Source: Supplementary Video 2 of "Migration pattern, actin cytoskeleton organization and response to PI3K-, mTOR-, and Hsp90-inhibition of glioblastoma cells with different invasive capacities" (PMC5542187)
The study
The authors film two human glioblastoma cell lines in culture and test how PI-103 (a PI3K/mTOR inhibitor) and NVP-AUY922 (AUY922, an Hsp90 inhibitor) act on shape, migration and the actin cytoskeleton.

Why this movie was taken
It belongs to the single-cell tracking assay. SNB19 cells carry mutated PTEN and p53. Unstained cells, phase contrast, ×10 objective, one image every 10 min over 18 h; the printed clock runs from 1 h to 19 h. Four panels: DMSO control (top left), PI-103 (top right), AUY922 (bottom left), both drugs (bottom right). Drugs were added 3 h before recording (study doses: PI-103 2 µM, AUY922 50 nM). Red dots appear to be software tracking marks, not a stain. Marked cells sit near panel centres, so views may be re-centred on them; this is not stated. Scale bar 20 µm.

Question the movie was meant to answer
How do the shape, protrusions and movement of individual cells compare between the four conditions over time?

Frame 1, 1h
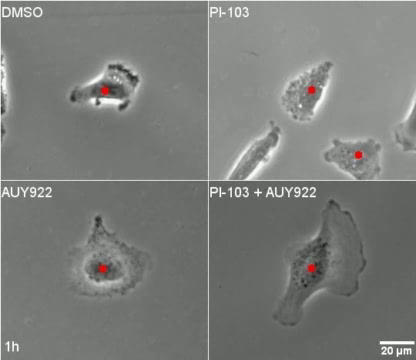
These are lone SNB19 glioblastoma cells crawling on a culture surface. Such cells normally advance by polymerising branched actin into a thin lamellipodium, gripping the substrate through adhesions, and pulling the body and tail forward with myosin. PTEN normally removes PIP3, the PI3K product that helps activate Rac at the front and Akt and mTOR downstream, so mutated PTEN probably leaves this pathway overactive. PI-103 blocks PI3K and mTOR; AUY922 disables Hsp90, the chaperone that stabilises clients such as Akt and, in other cells, FAK and Src. The experiment asks which parts of crawling depend on them.

The drugs have already had hours to act. The DMSO cell looks polarised, its fan-shaped margin thick and dark, as in ruffling, opposite a narrow process; phase-bright vesicles behind the ruffle may be macropinosomes. The marked PI-103 cells are granular and angular, with small projections and no broad, clear lamella. The AUY922 cell has flattened thin cytoplasm around its thick nuclear region and holds one tapered process. The doubly treated cell still spreads a wide, smooth lamella beside its granular body, so combined inhibition has not abolished lamella-like spreading here. With so few cells and no earlier frame, these differences cannot yet be assigned to the drugs, nor shape equated with movement.

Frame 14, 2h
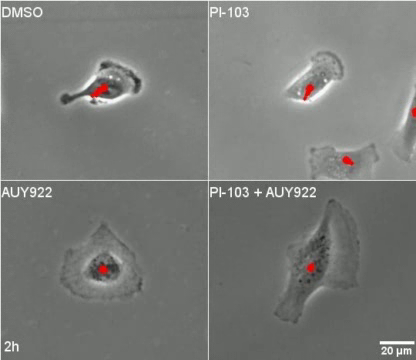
The DMSO and upper PI-103 cells are now crawling, while the two AUY922-treated cells change edge shape with little net travel. The lengthening tracks of the first two point back behind cells that stay centred, so the view does follow them; each has covered roughly 6 to 7 µm.

The DMSO cell keeps its ruffling front and withdraws a side protrusion. Its rear thins into a tail ending in a knob, probably where adhesions still hold against myosin pulling.

The PI-103 cell first pushes out a small tip, which widens into a crescent lamellipodium, then abruptly shortens its rear late in the hour. The absent lamella noted earlier was therefore transient: residual PI3K activity or PI3K-independent Rac/Arp2/3 activation could drive the front.

With AUY922, the slender process merges into a broad corner as cytoplasm spreads all round the nucleus, suggesting weak polarity. The doubly treated cell keeps its lamella, but the margin recedes slightly. Weak adhesion turnover is one possible cause.

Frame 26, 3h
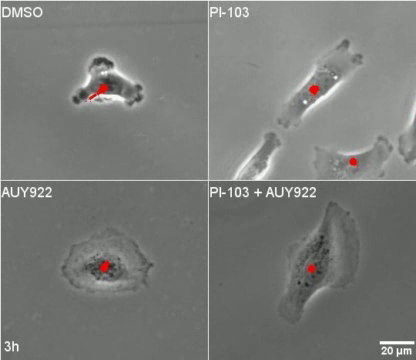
The fast-moving cells are now losing single-front polarity. In DMSO, the knobbed tail holds for about half the hour, then snaps in within about ten minutes, as expected when the last rear adhesions give way to myosin tension. The ruffling front splits into two lobes and a third forms where the tail was. Even so the cell advances about 5 µm, no slower than in the hour before, so the competing protrusions have not yet cost it speed.

The upper PI-103 cell pushes a new protrusion from its former rear while its crescent front breaks into two ruffling corners. Now stretched between two fronts, it gains no ground, and its shortened track suggests backtracking. A neighbour closes in behind with a ruffling tip, but that rear protrusion began before it came near and no contact is visible. Protrusion clearly survives PI-103; stable direction may not, though the control wavers too.

The AUY922 cell withdraws its pointed corner and becomes oval, and its fading nuclear halo suggests a flatter body. The doubly treated cell barely changes, its lower process only rounding off.

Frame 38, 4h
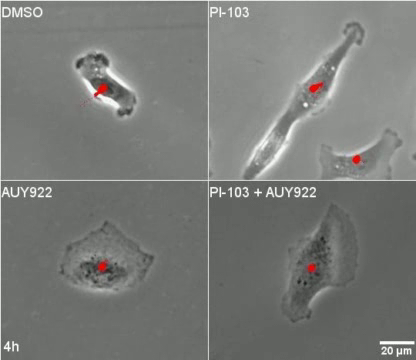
The control cell has gone from three competing fronts to two. Its lobe at the old tail site first protrudes again: within about ten minutes it shoots backward by some 8 µm, to almost the same spot the earlier tail held. It keeps its grip there for about half an hour, loses its dark knob, then retracts within about ten minutes, probably as adhesions yield to myosin tension. Ruffles at both ends of the remaining bar-shaped cell probably pull against each other, and it advances only about 4 µm.

The PI-103 cell meets its neighbour around mid-hour and the two stay joined or overlapping. Its far front collapses to a point at about the same time, flares, shrinks, then fans out again. The far tip reaches away while the body drifts a few micrometres toward the neighbour, stretching the cell. Contact may be redirecting protrusion, as in contact inhibition of locomotion, but the cells have not separated.

The AUY922 cell, less uniform than before, extends a pointed margin on one side while its granular centre lies near the opposite edge: asymmetry with little travel. The doubly treated cell merely reshapes its lower process into a small, dark-tipped foot.

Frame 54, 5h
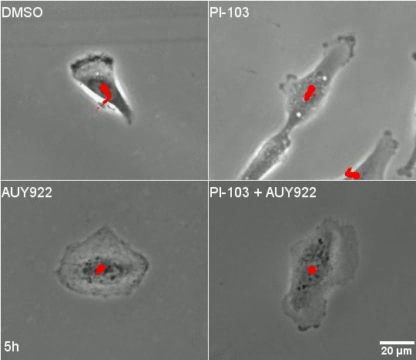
The control cell has settled its contest between two fronts and turned. Its ruffles on one side merge into a single broad lamellipodium, while the opposite end narrows, briefly flares again, then tapers to a tail. The track bends toward the winning front, an advance of about 8 µm. Self-reinforcing Rac activity at one end, with myosin contraction at the other, could explain this.

The PI-103 cell's far front collapses to a point within the first 20 minutes or so, reforms, and broadens. The bridge to its neighbour thins to a narrow neck as the body shifts several micrometres away, mostly late. This fits contact-induced repulsion better than before, but they remain joined and a new side ruffle shows that protrusion is still not confined to one front.

The AUY922 cell spreads thin cytoplasm along its formerly blunt side, recentering its granules and undoing last hour's asymmetry. The doubly treated cell is now remodelling: its foot widens into a dark-edged lamella as the opposite tip recedes, with almost no body displacement. Protrusion thus persists without productive travel, perhaps because adhesion release or contraction is poorly coordinated.

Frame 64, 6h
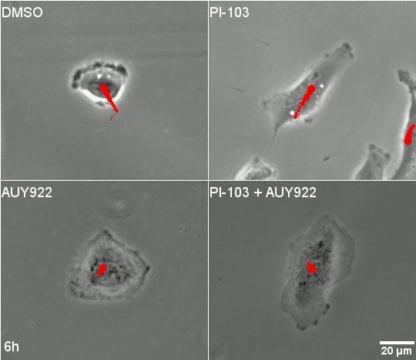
The control and PI-103 cells are now advancing in one direction, and both end by freeing their rear. The control cell holds its broad ruffling front while its tail stretches and regains a knobbed foot, then snaps in abruptly late in the hour, leaving a compact crescent. Its track has straightened, with about 10 µm gained, consistent with a steady front and myosin tension overcoming the rear adhesions.

The PI-103 cell pulls its bridge into a fine thread that finally parts, leaving a pointed tail, while the neighbour shortens and turns phase-bright. The separation strengthens the case for contact repulsion. The cell covers roughly 13 µm despite a narrow front and a spreading side lobe, so my doubt about stable direction under PI-103 weakens, though contact may be supplying the cue.

The AUY922 cell draws in one side, then re-extends its lower corner, becoming triangular with gathered granules. The doubly treated cell evens its outline as its side lamella recedes and the opposite margin widens. Both shift only a few micrometres, again remodelling without sustained travel.

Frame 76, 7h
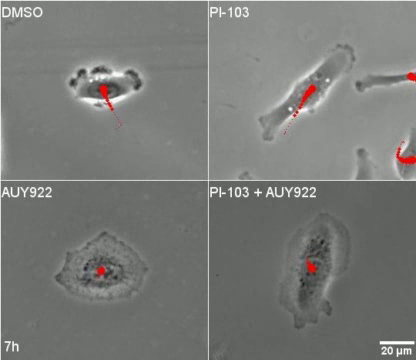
The control and PI-103 cells keep their headings for another hour, but each makes new protrusions at its rear. The control crescent widens and its ruffles break into separate clusters, yet it advances about 7 µm. A knobbed rear process appears within about ten minutes, too fast to be the old tail stretched by crawling, so it was probably a rear protrusion; it is gone within about half an hour.

The PI-103 cell withdraws its pointed tail and then its side lobe within about 20 minutes. Its fastest step accompanies the lobe's loss, which also shifts the cell's centre. Its front widens into a ruffling crescent while the rear extends, forks briefly, and becomes a flared foot. It still gains 10 to 11 µm after losing contact, suggesting persistence without continued contact, though rear protrusion remains unsuppressed.

The AUY922 cell re-extends one corner and spreads around centred granules. The doubly treated cell splits its lower edge into small dark-tipped feet. Both barely travel, strengthening the pattern of active edges without net translocation.

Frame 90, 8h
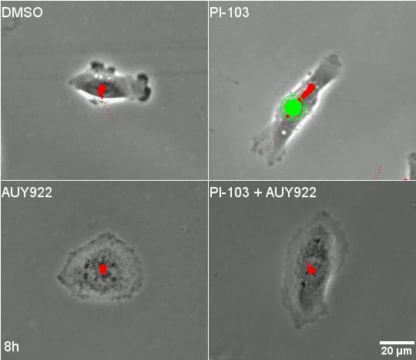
The control cell now slows as its front divides. Its ruffles separate into one cluster on the old leading margin and another on a side arm, while the opposite end tapers to a point. It gains only about 4 µm, half the previous hour's advance, probably because the two protrusions pull in diverging directions.

The PI-103 cell stretches its rear foot into a thin tail, retracts it within about 20 minutes, then quickly protrudes there again. Its tracked point still advances roughly 18 µm. A neighbour spreads a broad lamella against its side, draws up into a phase-bright round body about ten minutes later, then becomes a dark lump on its flank and can no longer be told apart, so it probably slid over or under the cell. As it does so, the cell's front narrows and its rear foot broadens into ruffling lobes. Those lobes are probably the cell's own: a bright granule that has ridden about 15 µm behind its centre for hours is now carried back toward them. Protrusion may thus be shifting away from the old front after contact, though the overlap leaves this uncertain.

The AUY922 cell rounds off one corner, and the doubly treated cell merges its small feet into one pointed margin. Neither travels appreciably.

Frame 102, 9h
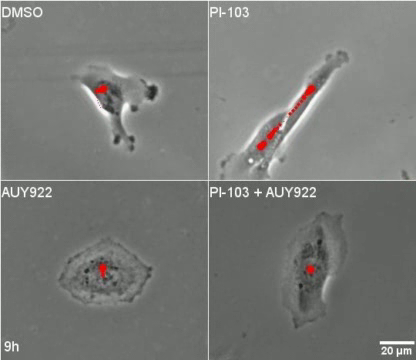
The two PI-103-treated cells, superimposed at the previous hour, now slide apart along one axis, and they have probably traded places. The bright granule that had long marked the rear of the followed cell moves steadily backward, about 14 µm this hour, inside the body that trails behind and spreads a wide ruffling lamella there. That body is most likely the original cell, now reversed. The slender cell heading onward, on the flank where the neighbour arrived, is then the neighbour, and the view has passed to it. Their tracked points separate from about 16 to 45 µm, and a bright boundary appears between the bodies. The reversal resembles contact inhibition of locomotion, in which colliding cells lose Rac activity at the contact and repolarise away (PMC4761371), but the neighbour simply carries on past. Both still ruffle and travel in PI-103. Division is unlikely without visible rounding of the whole and with a neighbour seen arriving.

The control cell remains stalled as its top ruffles subside into thin lamella. From its old rear side, a slender process of nearly 20 µm shoots out within about ten minutes, thickens and forks into two ruffling feet, perhaps where local Rac activity escapes suppression by the weakening front.

The AUY922 cell quickly points its rounded side, gaining opposed corners. The doubly treated cell extends another upper corner. Both still travel little.

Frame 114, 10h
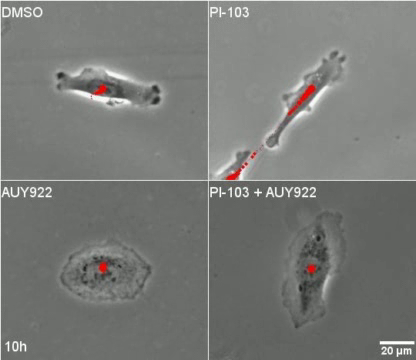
The followed PI-103 cell, probably the former neighbour, breaks free of the other cell by stretching and then releasing a very long tail. The tail thins for about 50 minutes while still reaching alongside the other cell, then shortens by at least 25 µm within the last ten, leaving a knobbed stub and a clear gap. Myosin tension overcoming the last rear adhesions could explain this, so PI-103 has not abolished rear release here. Small side protrusions appear just before and persist after the recoil, so they cannot simply result from it. The tracked points separate from about 43 to nearly 70 µm, supporting passage without lasting attachment.

The control cell loses its forked process within about 20 minutes as a ruffle arises at the opposite point. It becomes a bar with ruffles at both ends, and a brief side foot also fails, so competing fronts probably prolong its stall.

The AUY922 cell rounds toward an oval; the doubly treated cell slightly reshapes its side lamella. Neither travels appreciably.

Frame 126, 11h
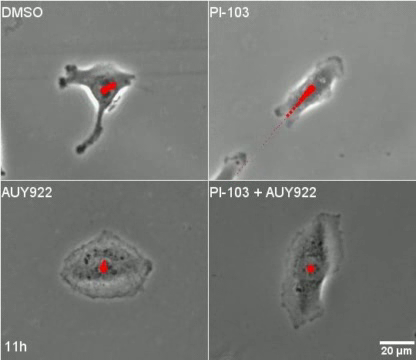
The control cell now breaks its two-ended stall by swapping one front for another. Its two ruffling ends hold for about 20 minutes; one then narrows and a slender process sprouts from the cell's flank. The process reaches roughly 30 µm within about 20 minutes, then thickens at its base and gains a dark tip. As it grows, the failing end thins to a necked foot and withdraws by about 18 µm within the last ten minutes. Competition for Rac activity or membrane, with myosin pulling in the weaker end, could explain this order, but the centre shifts only a few micrometres.

The PI-103 cell clears its tail stub within about ten minutes, broadens its front into a crescent and advances about 12 µm, judged against fixed debris. Its neighbour's ruffling near edge extends about 10 µm toward it, so the parting leaves no lasting repulsion.

The AUY922 cell pushes out a blunt peak and widens its opposite thin margin; the doubly treated cell barely reshapes. Neither travels appreciably.

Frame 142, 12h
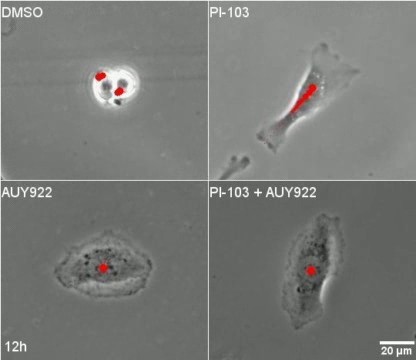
The control cell stops crawling and divides, the first division seen here. Within about ten minutes it pulls in its roughly 30 µm process, leaving a fine retraction fibre, while a ruffling arm reaches out opposite its old front. It stays spread for about another ten minutes, then within the next ten becomes a phase-bright sphere about 19 µm across, as expected when mitotic Cdk1 loosens adhesions and RhoA-driven cortical myosin rounds the cell. It remains round for about 20 minutes, elongates, and about 40 minutes after rounding is two similar joined bodies, each with its own dark centre, which fits anaphase and cytokinesis better than death. Approaching mitosis may have contributed to the stall and retractions I credited to front competition.

The PI-103 cell keeps its heading while its front fans to about 25 µm wide. Its rear holds a flared foot, so it stretches from about 50 to nearly 70 µm.

The AUY922 cell sharpens one corner; the doubly treated cell barely changes. Neither rounds or travels, but one control division cannot show that drugs block mitosis.

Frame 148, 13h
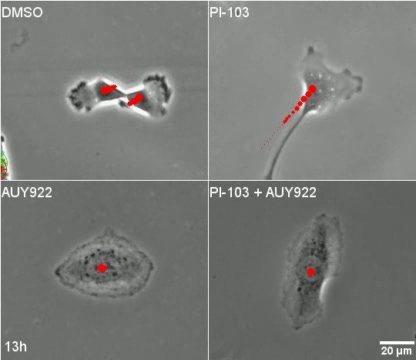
The control daughters now leave mitosis and pull apart, confirming the division. Within about ten minutes the bright pair flattens and darkens as each daughter readheres, and both raise ruffling lamellipodia at their outer ends, facing away from each other. Falling Cdk1 activity permits respreading, and Rac active at the poles while RhoA remains at the furrow could explain this mirrored polarity. The pair lengthens from about 28 to 60 µm over roughly half an hour as the junction thins to a narrow bridge. Traction probably helps to draw it out, but final abscission is not visible.

The PI-103 cell withdraws its flared rear foot and draws the rear into a tail at least 45 µm long, still extending out of view. The body advances about 12 µm in half an hour, so rear attachment has not stopped it. Late on, the front recedes between two protruding lobes.

The AUY922 cell loses the bright ridge beside its body, probably flattening; the doubly treated cell barely changes. Neither travels appreciably.

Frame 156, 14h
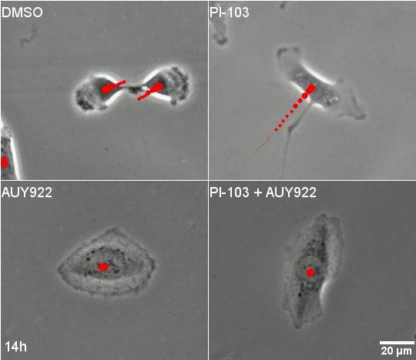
The control daughters keep separating, now mainly by drawing their bodies up behind fronts already in place. The tracked points part from about 16 to 30 µm while the pair's total length grows only from about 59 to 66 µm, so both daughters become more compact behind ruffling outer margins. Myosin contraction pulling against adhesions at the two fronts probably supplies the force. Their junction thins into a narrow strand, most clearly late in the hour, with a dark swelling. It could be a midbody, but the small knob earlier beside the junction is an alternative, and the daughters still look connected.

The PI-103 cell loses its single front: its two lobes swing apart to opposite ends, leaving a taut, concave edge between them. Its body nevertheless keeps the old heading and advances about 14 µm in 40 minutes, close to its previous pace. Its tail thins but has not released, so neither the opposed lamellae nor the tail's hold has yet slowed it much.

The AUY922 cell broadens its small peak into a shoulder; the doubly treated cell barely changes. Neither travels appreciably.

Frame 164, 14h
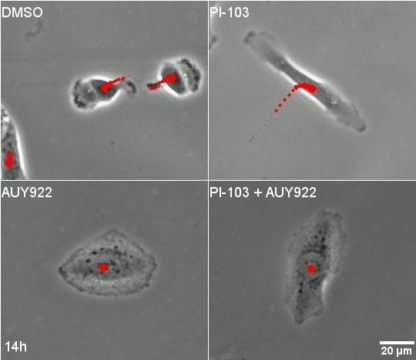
The control daughters now appear to complete their separation. Over about 20 minutes the strand between them thins to a thread and then disappears, which fits abscission, usually ESCRT-III-driven, though phase contrast could miss a finer thread. The dark swelling stays with one sister as a stub, so it could be an inherited midbody or just a rear knob. The tracked points part from about 30 to 38 µm behind ruffling fronts. Late on, the stubless daughter suddenly extends a curved process of about 10 µm toward its sister, so its former cleavage side can protrude again.

The PI-103 cell draws in the near part of its long tail, shrinking it to a stub in about 20 minutes and then absorbing it. A faint thread lingers along the tail's former line before fading from view, so the far end may still be attached or left behind. The body does not resume its old heading: the opposed lobes stretch it from about 65 to 88 µm, its track turns sharply toward one of them, and it slows to about 9 µm in 40 minutes. Slowing after the tail shortens points to competing fronts, more than tail drag, as the cause.

The AUY922 and doubly treated cells barely change.

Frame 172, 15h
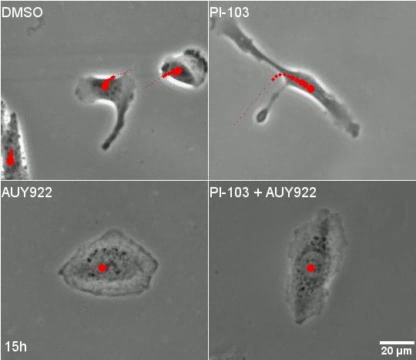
The stubless control daughter turns its short process into a major arm on its former cleavage side. The arm reaches roughly 30 µm within about ten minutes, then lengthens a little and thickens at its base as the old front loses its dark ruffles. Competition for Rac or membrane could explain this, as in the mother. The sister draws its stub into the body, leaving midbody inheritance unresolved, and keeps its ruffling front. The daughters part only a few micrometres more.

The PI-103 cell is settling its tug-of-war: one end leads the body about 13 µm while the opposite arm thins to a neck but stays anchored, stretching the cell to 100 µm or more. A knobbed object about 6 µm wide approaches thin end first, and its stalk meets the cell's flank. It travels along the very line where the released tail and its faint thread lay, so it is probably the tail's far end. It could have let go late and been reeled in on a thread too fine to see, rather than being a small neighbour.

The doubly treated cell fills its side notch with thin cytoplasm; the AUY922 cell barely changes. Neither travels appreciably.

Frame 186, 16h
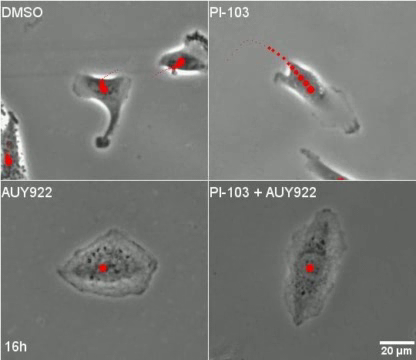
The PI-103 cell resolves its tug-of-war and makes its longest advance so far, about 28 µm in 70 minutes. Its losing arm withdraws to a paddle-ended stub over the first 20 minutes, shoots out again by nearly 20 µm as a thin process, then collapses by about 30 µm within about ten minutes and is drawn in over the next ten. That collapse fits sudden failure of rear adhesions under myosin tension. The cell shortens to just under 60 µm behind a broad, thin lamella, though a small foot reappears at its rear. The knobbed object shortens its stalk, is drawn into the flank and is lost within about 20 minutes. This favours the far end of the old tail being retracted on its tether over a small neighbour, but fusion or engulfment of a detached fragment cannot be excluded.

The stubless control daughter keeps its long arm, whose tip swells into a dark, probably ruffling foot, but its opposing thin front persists and the body barely moves. Its sister ruffles onward, parting them by about 5 µm more.

The AUY922 and doubly treated cells still barely change.

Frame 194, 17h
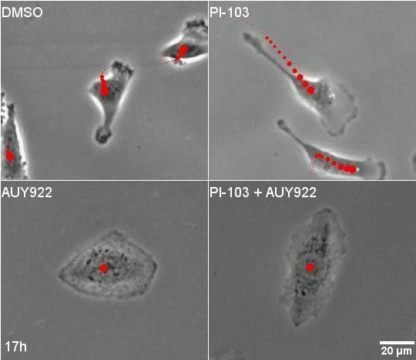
The PI-103 cell keeps its heading but fails to suppress its rear. Within the first 10 to 20 minutes its small rear foot pushes backward by several micrometres, so that step is true protrusion rather than passive stretching. The foot then probably holds to the substrate while the body, behind a broad thin lamella, crawls roughly 20 µm onward. This draws the rear into a thin, knobbed tail and lengthens the cell from about 55 to 80 µm. The neighbouring cell adopts the same form, a knobbed tail behind a ruffling front, so persistent travel under PI-103 is not unique to one cell.

The stubless control daughter swaps fronts again. Late on, a dark ruffle erupts at the body corner opposite its long arm and broadens, while the thin side lamella withdraws by about 9 µm. The arm persists, so two opposed ends probably still limit travel. Its sister moves about 5 µm farther away.

The AUY922 and doubly treated cells ripple their margins slightly but do not appreciably travel.

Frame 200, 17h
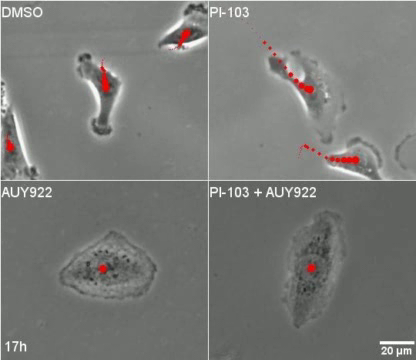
The PI-103 cell frees its rear again: over roughly 20 minutes the knobbed tail sharpens to a point and then shortens to a blunt stub, taking the cell from about 80 to just under 60 µm. It still gains roughly 10 µm in half an hour, so the anchored foot was a delay rather than a block, and myosin tension probably released it. Its broad front meanwhile narrows to a tip near the neighbour as lamella spreads along one flank. No contact is visible, so the cause of this reshaping is open. The neighbour draws in its own tail within about ten minutes and becomes a compact fan behind a crescent lamellipodium.

The control daughter abandons its newest front. It withdraws a side corner, then sprouts a thin lamella from that same side, which darkens into ruffles as the old corner goes blunt. The long arm's foot broadens, and the body shifts about 4 to 7 µm toward it, as if traction there is starting to win.

The AUY922 and doubly treated cells barely change.

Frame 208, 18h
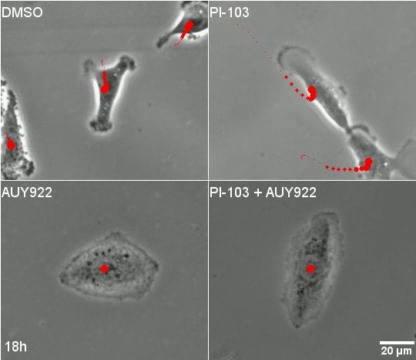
The PI-103 cell reverses direction around contact with its neighbour, as in contact inhibition of locomotion. Its forward tip meets the neighbour within about 20 minutes and spreads against or over it. A lobe already present at its opposite end then becomes a broad, ruffling crescent as the rear stub is absorbed. Over the last 20 minutes the contacting front collapses to a narrow neck, the flank lamella recedes, and the track hooks back by roughly 5 to 7 µm. Because the lobe predates contact, touching probably reinforced rather than created the new front. The neighbour keeps a ruffle beside the junction, so repulsion is not mutual, and they remain joined or overlapping.

The control daughter extends a dark-tipped arm within about ten minutes while its other ruffling corner withdraws, then partly returns. With three competing ends, it barely moves. Its sister draws out a knobbed tail while moving about 5 µm farther away.

The AUY922 and doubly treated cells barely change.

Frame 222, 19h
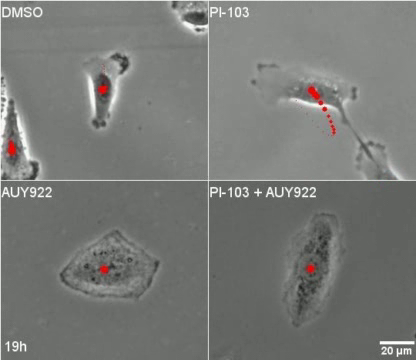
The PI-103 cell escapes its neighbour by crawling roughly 25 µm behind its new front, so last hour's hook was a genuine reversal. Its crescent broadens into a thin lamella as the contacting neck is drawn into a straight, thin tail. The tail still runs across the neighbour's ruffling margin, indicating overlap rather than simple edge contact, and its hold there has not stopped the body. Late on, the front ruffles break up and a dark-tipped side foot appears, so protrusion is again not confined to one end.

The control daughter passes its dominant ruffle back and forth between its two front corners. The leading corner quietens to a point while the other ruffles broadly for about half an hour; then both ruffle, and the first regains the lead as the second thins to pale lamella. Shifting local Rac activity could explain this, with only about 1 µm of net travel. Its sister withdraws its tail within about ten minutes.

The AUY922 cell slightly sharpens a corner and the doubly treated cell barely changes. Both end as spread, nearly stationary cells, suggesting that Hsp90 inhibition restrains travel more than PI-103 alone, though so few cells cannot prove it.

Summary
SNB19 cells crawl by coordinating protrusion, adhesion and rear release, probably through Rac/Arp2/3-driven actin, substrate grip and myosin tension. The control cell advanced behind one ruffling front (5–7 h), then slowed as fronts competed (8–11 h). It rounded and divided around 12 h. Its daughters respread and separated by about 14 h; the marked one kept swapping fronts with little travel, while its sister moved away steadily.

The first PI-103 cell parted from one neighbour (6 h), then met another that slid over or under it (8–10 h). A bright granule carried by the first cell shows that it probably reversed there, and the view passed to the neighbour that carried on. That second cell stretched and released tails repeatedly, resolved a tug-of-war between opposed lobes (14–16 h), and reversed on touching another cell (18–19 h), with a tail still attached at the end.

The AUY922 and doubly treated cells remodelled their margins early, then became nearly static. The doubly treated cell's wide lamella at 1 h gave way to a narrower, spindle-like spread shape. Neither rounded for division.

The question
The movie answers this partly. The control cell was compact, with thick ruffles and changing arms, and averaged about 5 µm/h before mitosis. The followed PI-103 cells became longer and thinner; the first averaged roughly 8 µm/h and the second roughly 17 µm/h, so PI-103 did not block protrusion, rear release or travel here. That agrees with a report that SNB19 migration responds much less to PI3K/mTOR inhibition than that of DK-MG cells (PMC6446411). The AUY922 and doubly treated cells stayed broadly spread with small edge changes and ended within about 10 µm of where they began. The 6 h, 11 h, 15 h and 19 h frames show this contrast. With one or two followed cells per condition, differing neighbour contacts, a control division and a probable change of followed cell under PI-103, the movie cannot establish drug effects, test synergy or identify the molecular cause.

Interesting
1. The control mother (11 h) and one daughter (15 h) each grew a roughly 30 µm arm within about 10–20 minutes as an older front weakened. Protrusions may compete for Rac or membrane. The sequence is clear; the cause is a guess, and the mother was nearing mitosis. Rac and membrane-tension biosensors, with local photoactivation of Rac, could test it.

2. In two PI-103 collisions one cell reversed while its partner did not recoil: the first cell probably turned back as a neighbour passed (8–10 h), and the second reversed as its partner kept ruffling (18–19 h). Contact inhibition of locomotion may survive PI-103 but act on one partner, perhaps depending on which part of the cell is touched. Confidence is low to moderate, because the first case rests on a granule's path and the second cell's new lobe predated contact. Scoring many collisions with and without PI-103, with different membrane labels in mixed cells, would help.

3. The AUY922 cell kept nearly the same corners from 15 to 19 h, joined by smooth edges. Long-lived corner adhesions could explain its immobility. The shape is clear, but adhesions are unseen, and weak contraction or polarity is possible. Paxillin imaging with FRAP, traction-force microscopy and drug washout could distinguish these.

